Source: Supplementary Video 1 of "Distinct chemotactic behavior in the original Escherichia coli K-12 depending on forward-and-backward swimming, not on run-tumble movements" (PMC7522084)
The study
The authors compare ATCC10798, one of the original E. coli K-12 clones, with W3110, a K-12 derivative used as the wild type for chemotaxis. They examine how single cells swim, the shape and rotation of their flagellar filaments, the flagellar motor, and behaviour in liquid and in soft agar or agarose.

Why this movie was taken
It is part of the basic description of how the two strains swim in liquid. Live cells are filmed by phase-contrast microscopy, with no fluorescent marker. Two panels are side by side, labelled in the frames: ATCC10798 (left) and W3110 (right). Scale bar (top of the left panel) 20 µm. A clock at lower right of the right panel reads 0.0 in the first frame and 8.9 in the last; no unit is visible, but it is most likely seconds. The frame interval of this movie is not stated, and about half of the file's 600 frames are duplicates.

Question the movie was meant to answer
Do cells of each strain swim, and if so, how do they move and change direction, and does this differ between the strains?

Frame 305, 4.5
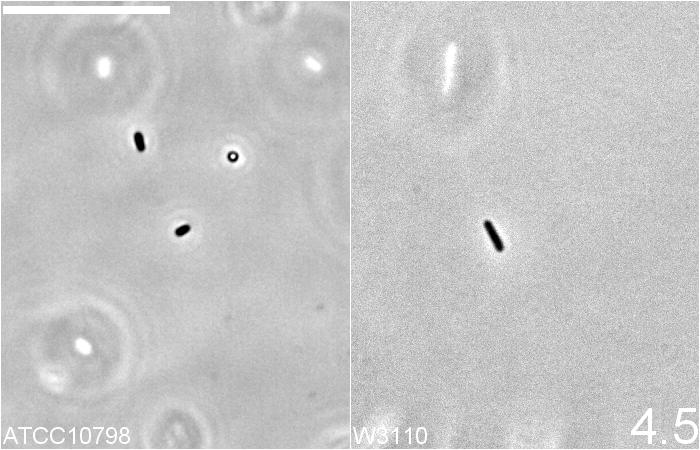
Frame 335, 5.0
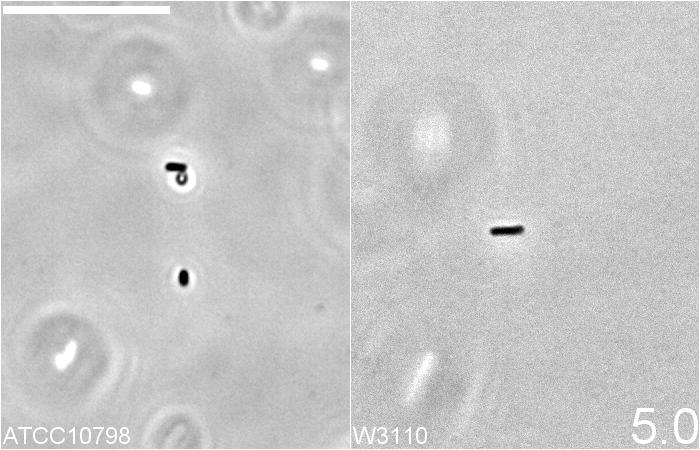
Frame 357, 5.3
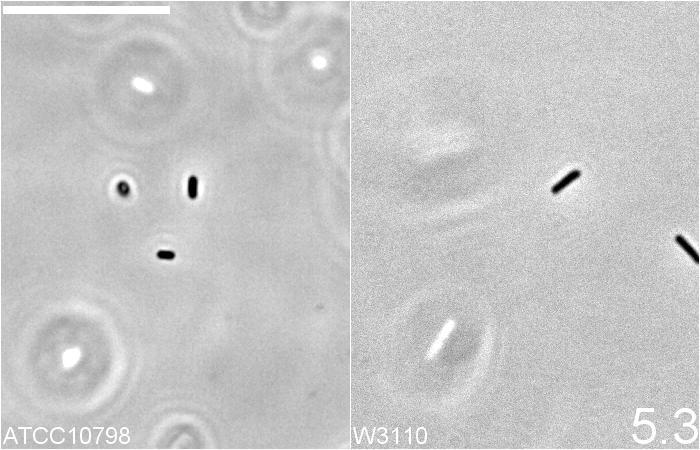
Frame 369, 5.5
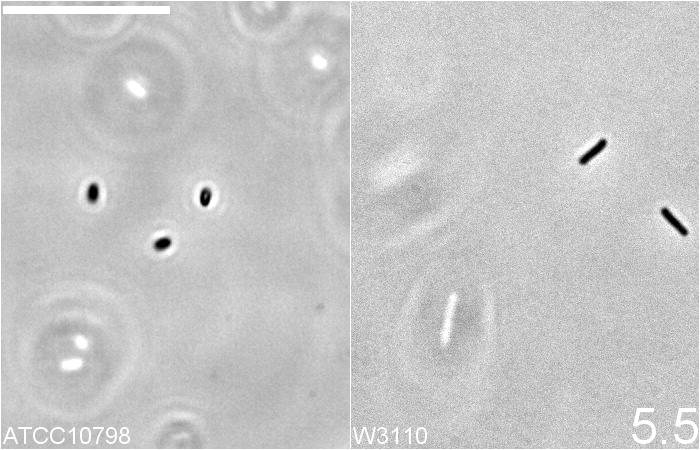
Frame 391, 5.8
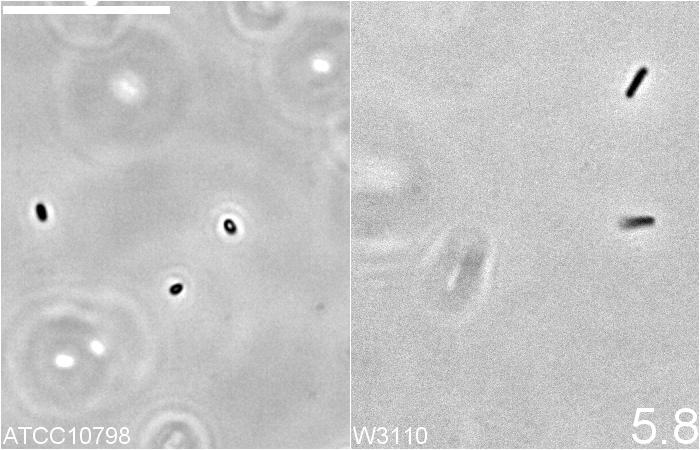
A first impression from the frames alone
Successive legs of the reversing cell may alternate between fast and slow, suggesting push/pull asymmetry. From the noted tracks: the run ending near 4.9 reaches about 20 µm/s, the next leg to 5.45 is about 8–11, then about 17–19 to 6.0, then about 13–16. Later a leg of about 12–20 ends near 7.9, the retreat to 8.26 is about 6–8, and the last leg is about 20–22 (clock as seconds). Counting the noted turns, including the less certain one near 6.5, puts the fast legs on one parity and the slow legs on the other. Inference: one rotation sense gives stronger net thrust, through different motor output, filament shape or flow around body and bundle when pulling. The middle short legs (6.5–7.1) do not separate clearly, the 4.9 turn is only about 110°, and motion in depth can lower in-plane speed.

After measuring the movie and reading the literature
Fast and slow swimming legs, not reliably alternating
One back-and-forth swimming E. coli cell shows large speed differences between successive legs, but several slow legs are at least partly swimming up or down through the focus and the alternation depends on how turns are counted, so one flat movie cannot show that pushing and pulling differ in strength.

A single movie of one cell cannot settle this: neither flagellar rotation sense nor true 3D speed could be measured, and parity tests using automatic turn finding do not reach significance over the whole track (p=0.20-0.86 in 12 of 12 settings).

The question was whether a reversing ATCC10798 cell swims alternately fast and slow, as if its flagella push and pull unequally. I tracked the cell through all 600 frames. With hand-placed turns, the nine legs from frame 307 run at 15.0, 10.5, 15.6, 10.0, 6.8, 10.4, 17.1, 6.0 and 17.4 µm/s. Thus 4 of 5 legs of one parity are fast and 4 of 4 of the other slow. The exception is leg 444-460. The exact test gives p=0.079, and 0.029 if that leg is dropped, which is a post hoc choice. The contrast survives matching for duration. But just before the window two consecutive legs are both slow, and zigzag counts are at chance.

Depth is a real confounder, but only a partial explanation. In fast legs the rod precesses nearly across its path and flashes end-on; the fitted axis mostly agrees with the travel direction. In legs 251-270, 274-289 and 444-460 it instead turns steadily at full length within the image, as expected of a cell swimming along the light path. Legs around frame 440 also leave focus and return. Across 15 legs of this cell, speed rises with the inferred in-plane fraction (rho 0.77, p=0.0007); within the reader's window the relation is not significant (0.62, p=0.10). Among five slow legs there, three carry a depth sign at least in part; 336-363 and 465-477 do not clearly. A rough correction leaves a parity difference (p=0.048, or 0.10 with another segmentation). The vertical leg is the one that breaks the alternation, so removing it helps the reader's idea.

Counting turns is uncertain: at frame 272 the path reverses but the body's spin keeps its sense; at 440 it flips. Reading this as motor switching is inference. Flow is excluded: drift is under 0.5 µm/s.

The curly-flagellin strain in Video 8 shows no alternation, but its control behaves alike, so that test is weak. The paper's labelled cells average 8.7 forward and 9.1 backward, and related species show similar push and pull speeds. Neither rules out a difference within one cell.

I judge depth, variation and counting the likelier account (about 50%), a difference between rotation senses possible (about 30%), and uneven filament switching or bundling the remainder.

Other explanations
Speed difference between the two rotation senses (push/pull): about 30%. For: 4 of 5 fast against 4 of 4 slow legs, clean without the vertical leg j, survives duration matching. Against: whole-track parity p=0.20-0.86 over 12 of 12 turn-finder settings; one cell; sense of rotation unseen; the paper's labelled cells average 8.7 forward and 9.1 backward, although with n=14 forward and large SDs they do not exclude a within-cell difference. 
Two filaments (mean 1.8 per cell) not switching or bundling together in some legs: about 20%, overlapping. For: leg m stays slow (about 7-8) after correction; paper notes poor bundling in multi-filament cells. Against: filaments invisible here, untested. 
Background flow: below 5%. For: fast legs f, h, l, n all head down-screen. Against: drift of defocused cells 0.3, 0.4 ± 0.2 µm/s; same cell ran up-right at about 18. 
Short legs bounded by stops: in the window speed rises with duration (rho 0.80, p=0.01), but the difference remains with the first 12 frames only, so not sufficient. 
Duplicate frames: not supported.

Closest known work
PMC7522084 (opened; source): same strain, mean forward and backward speeds nearly equal; does not follow successive legs. 
PMC5711944 (opened; nearest in kind): P. putida, pushing 25.4, pulling 29.0 (no difference detected), wrapped 15.5 µm/s; it cites Theves 2013 on two alternating speeds (not opened) and says not every reversal changes speed. Same: speed change at reversals in one cell. Different: polar tuft, wrapping imaged. 
PMC8478464 (opened): V. cholerae in 3D, forward 90, backward 86 µm/s, speed varies within runs. 
Left as new, if real: within-cell two-speed reversal in E. coli with curly filaments; seen in 1 cell and not established.

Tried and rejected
My first reading, that depth foreshortening explains the pattern, was narrowed: it is clear in c, d, j, partial in i and m, absent or weak in g and k, and removing j strengthens the alternation. Sliding 3D precession fits are unreliable for short or steep legs. Speed versus projected length was not significant in the other ATCC10798 tracks. Net |image spin| did not correlate with speed (rho -0.24, p=0.39). Flow rejected. Short-leg bias insufficient. Automated alternation in other movies not specific.

